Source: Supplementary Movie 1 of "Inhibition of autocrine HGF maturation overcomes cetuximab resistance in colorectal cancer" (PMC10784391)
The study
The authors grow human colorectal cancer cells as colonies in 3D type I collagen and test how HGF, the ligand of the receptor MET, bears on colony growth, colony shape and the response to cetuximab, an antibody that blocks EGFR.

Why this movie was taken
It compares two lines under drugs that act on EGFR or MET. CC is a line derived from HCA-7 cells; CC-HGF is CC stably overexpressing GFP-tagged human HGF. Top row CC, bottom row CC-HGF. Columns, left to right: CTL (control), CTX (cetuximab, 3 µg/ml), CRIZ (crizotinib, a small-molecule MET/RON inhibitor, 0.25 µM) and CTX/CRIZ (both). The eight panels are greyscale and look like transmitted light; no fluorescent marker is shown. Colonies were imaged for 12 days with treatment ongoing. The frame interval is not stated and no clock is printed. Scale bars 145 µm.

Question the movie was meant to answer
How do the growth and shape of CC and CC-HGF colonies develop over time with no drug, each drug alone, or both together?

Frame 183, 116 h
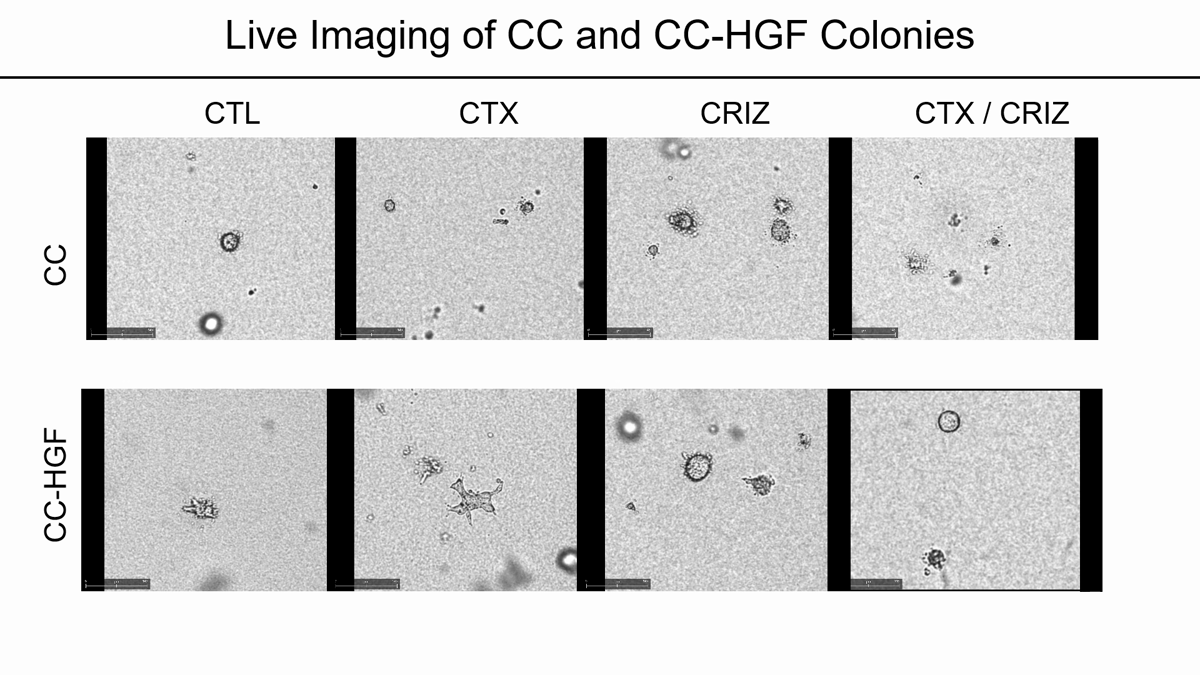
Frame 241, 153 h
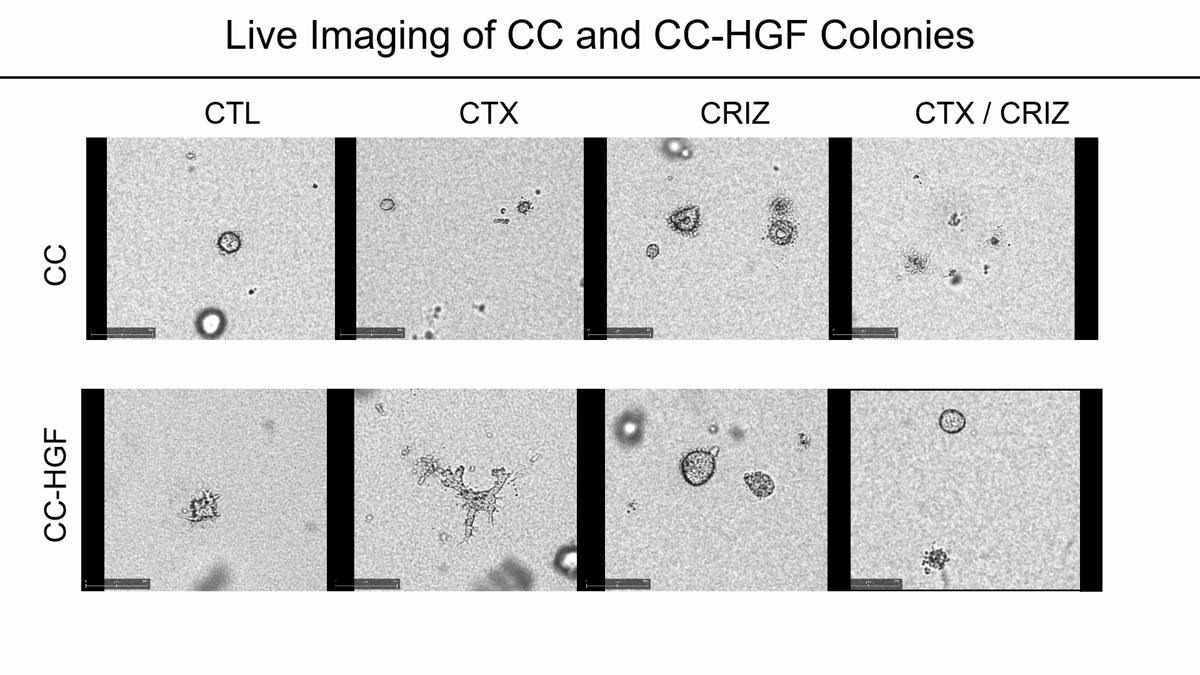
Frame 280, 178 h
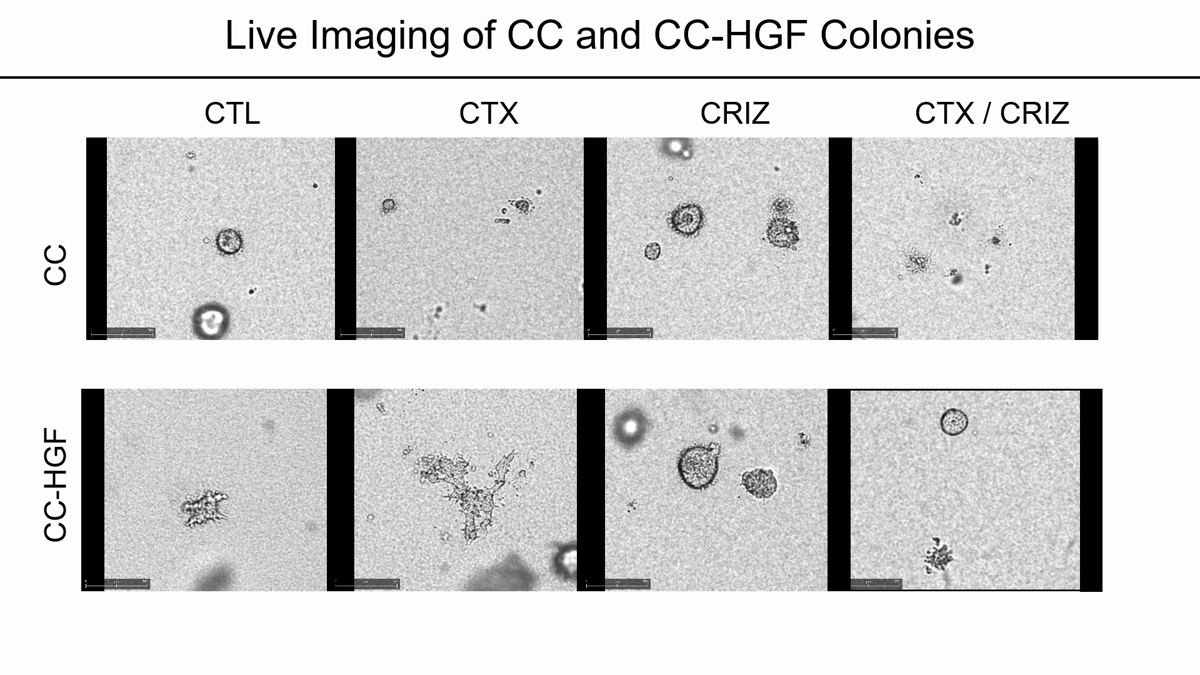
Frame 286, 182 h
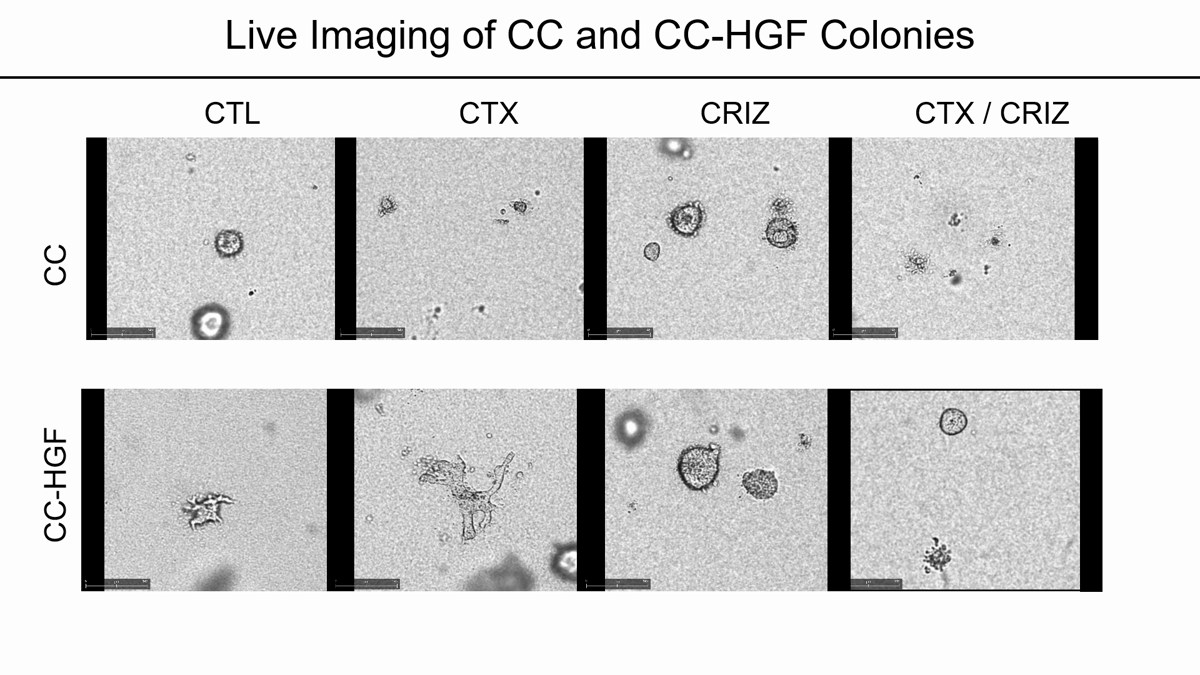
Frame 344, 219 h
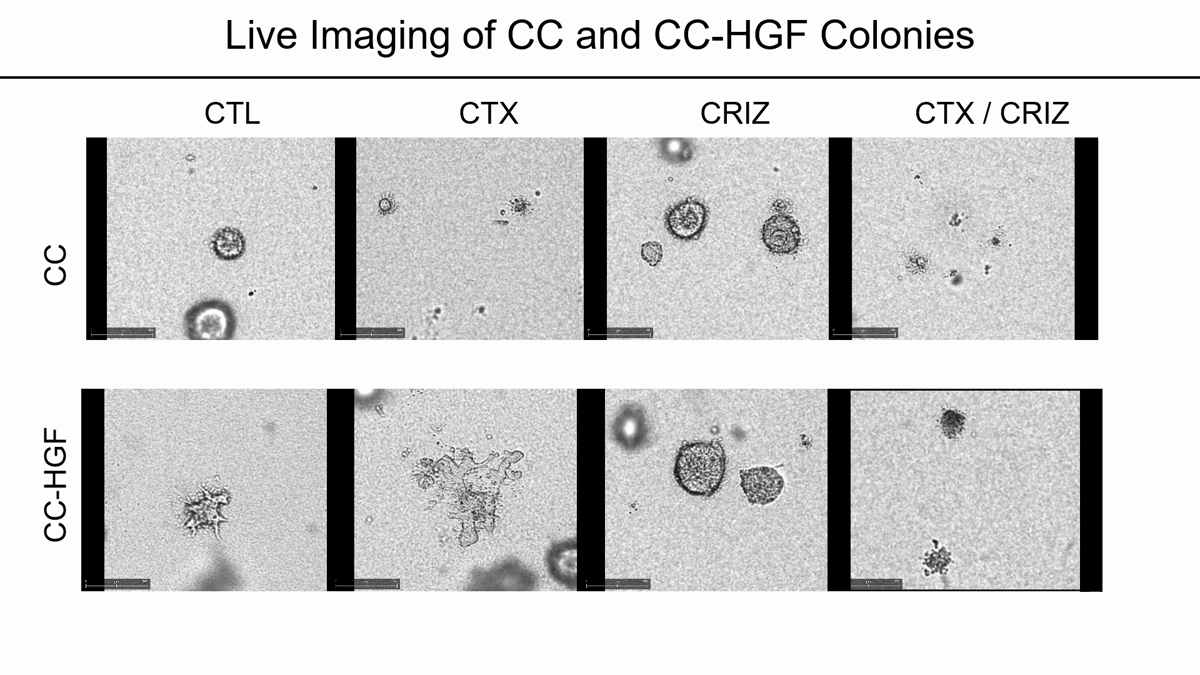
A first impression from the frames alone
A smoothly expanding colony under both drugs collapses within about one imaging step and never recovers. Seen: after more than 100 h of smooth widening to about 70 µm, the ring becomes a smaller, dark granular mass between about 184 and 185 h and stays that way to 288 h. Its granular neighbour does not change, so a focus shift alone is unlikely. Inference: gradual drug killing should shrink or roughen a colony over many hours, so this speed suggests loss of epithelial integrity, cyst rupture or synchronous death. A panel-wide focus or contrast shift occurs only a few hours earlier (about 181-182 h). A plate disturbance such as a medium or drug change could therefore be the trigger, but none is documented.

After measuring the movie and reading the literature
One colony breaks down between two consecutive pictures
One round cancer-cell colony that had grown slowly for over a week under two drugs turned, within about two hours, into a dark fragmenting mass that never grew again; none of the 19 other spots tracked in the movie showed so large a sudden change.

What cannot be tested comes first: there is no death marker, lumen dye, z-stack, feeding log or second movie, so the cause and the kind of death stay open.

What is seen is one colony. In the CC-HGF panel under cetuximab plus crizotinib, a smooth round colony grows to about 80 µm over 183 h. Between two captures about 1.9 h apart it becomes a dark, ragged mass with bleb-like bodies around it, and it does not grow again in the remaining 103 h. Of 20 spots followed in all eight panels, this is the only clear case: its lasting one-step darkening is 84.7, the next are 21.3 and 18.4, and colonies that keep growing reach 14 to 16. It is also the largest local darkening in a search of the whole movie. The first reader's 'smaller' is wrong: area is 976 px before and 1017 px after. The change was not wholly unannounced, since a dark central speck and then a thinner rim appear in the hours before.

Focus and splicing are unlikely. A particle beside the colony, background marks and the granular neighbour stay in place, although background and neighbour correlations dip slightly at the step.

The best reading is death of the whole colony, probably drug-related; this is inference. Loss of a lumen could be the first step. A plate-wide brightness step comes about 5.7 h earlier and medium was changed every two to three days, but a bigger step left the colony growing, and a random event would fall this close to one of four steps 11% of the time. Spontaneous death is not excluded: only three control spots were followed.

I first took a small CC + crizotinib ring as a second example. It looks similar by eye, but its darkening fades back and its score overlaps that of healthy colonies. I withdraw it, and with it any argument for or against specificity to the drug pair.

The paper prints this colony's end state (Fig. 4C) and reports lower colony count and area under both drugs (Fig. 4A, S5) with a small G1 rise (Fig. S6). I found no statement of filmed death. Rapid death of colorectal organoids under other EGFR-pathway drugs has been filmed (PMC5127645). This is one more case of a known kind. A death reporter, a lumen dye and 10-min imaging of many colonies per arm, with untreated controls and logged feeding, would decide it.

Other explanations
(1) Loss of a fluid-filled lumen or rupture as the first step, about 30%, compatible with death. For: clear-centred thin ring before, opaque after; the paper says CC colonies have hollow lumens. Against: area does not fall; the paper says CC-HGF colonies lack a lumen, though crizotinib makes them look more cystic; no lumen marker. (2) Medium or drug change as trigger, about 30%. For: plate step three captures before; medium changed every two to three days. Against: a larger step at 177/180 left this ring growing; neighbour unchanged. With four candidate steps (177, 283, 386, 432; chosen by me from shifts and brightness), 16 of 150 captures lie within three captures after one, so chance gives 0.11 for one event: no evidence either way. A CC + cetuximab colony roughens further at 283 but had begun by 274. (3) Spontaneous colony death unrelated to drug, about 25%: only 2 control CC and 1 control CC-HGF spots were followed, and none did it, too few to exclude. (4) Focus or stage shift, under 3%. (5) Splice, under 2%. (6) Spreading death such as ferroptosis, about 3%: 1.9 h sampling cannot show a wave. Rivals 1-3 overlap with the main reading, so figures do not sum to 100.

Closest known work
Nearest: PMC5127645 (opened in passages): 15 min live imaging of colorectal cancer organoids under EGFR/HER2 + MEK inhibitors shows very rapid induction of cell death in RAS-wild-type organoids at high dose and mostly arrest at low dose. Same: colorectal 3D colonies dying on film under EGFR-pathway blockade. Differs: other drugs, within 72 h. Left as new: one colony under EGFR + MET blockade that switches in under 1.9 h after 7.6 days of growth. PMC6407678 (opened in passages): same cell family, cetuximab + crizotinib, G0/G1 arrest, apoptosis left for future study. PMC9170716 (passages): image-based live/dead calls in drug-treated colorectal organoids. PMC10060271 (passages): brightfield time-lapse of organoids with a death dye. PMC11947162 (passages) and PMC11639682 (abstract only): ferroptosis spreading between cells; analogy only.

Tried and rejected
My own first claim of a second event: by eye the CC + crizotinib ring at 208-211 resembles the first and its core falls 41.7, but another capture-to-capture change in that same track is 21.9, the core returns from -116.3 to about -79 by 151 h (before value -74.6), and the census score overlaps growing colonies; dropped as a repeat, so it no longer argues against combination specificity. Other rejected: focus, splice; shrinkage; plate step as demonstrated trigger (chance 0.11); out-of-focus CC-HGF + crizotinib spot as a case; CC control score at 165, a patch of bleb-like debris on a colony that keeps growing. First registration run failed for memory, rerun as a check.

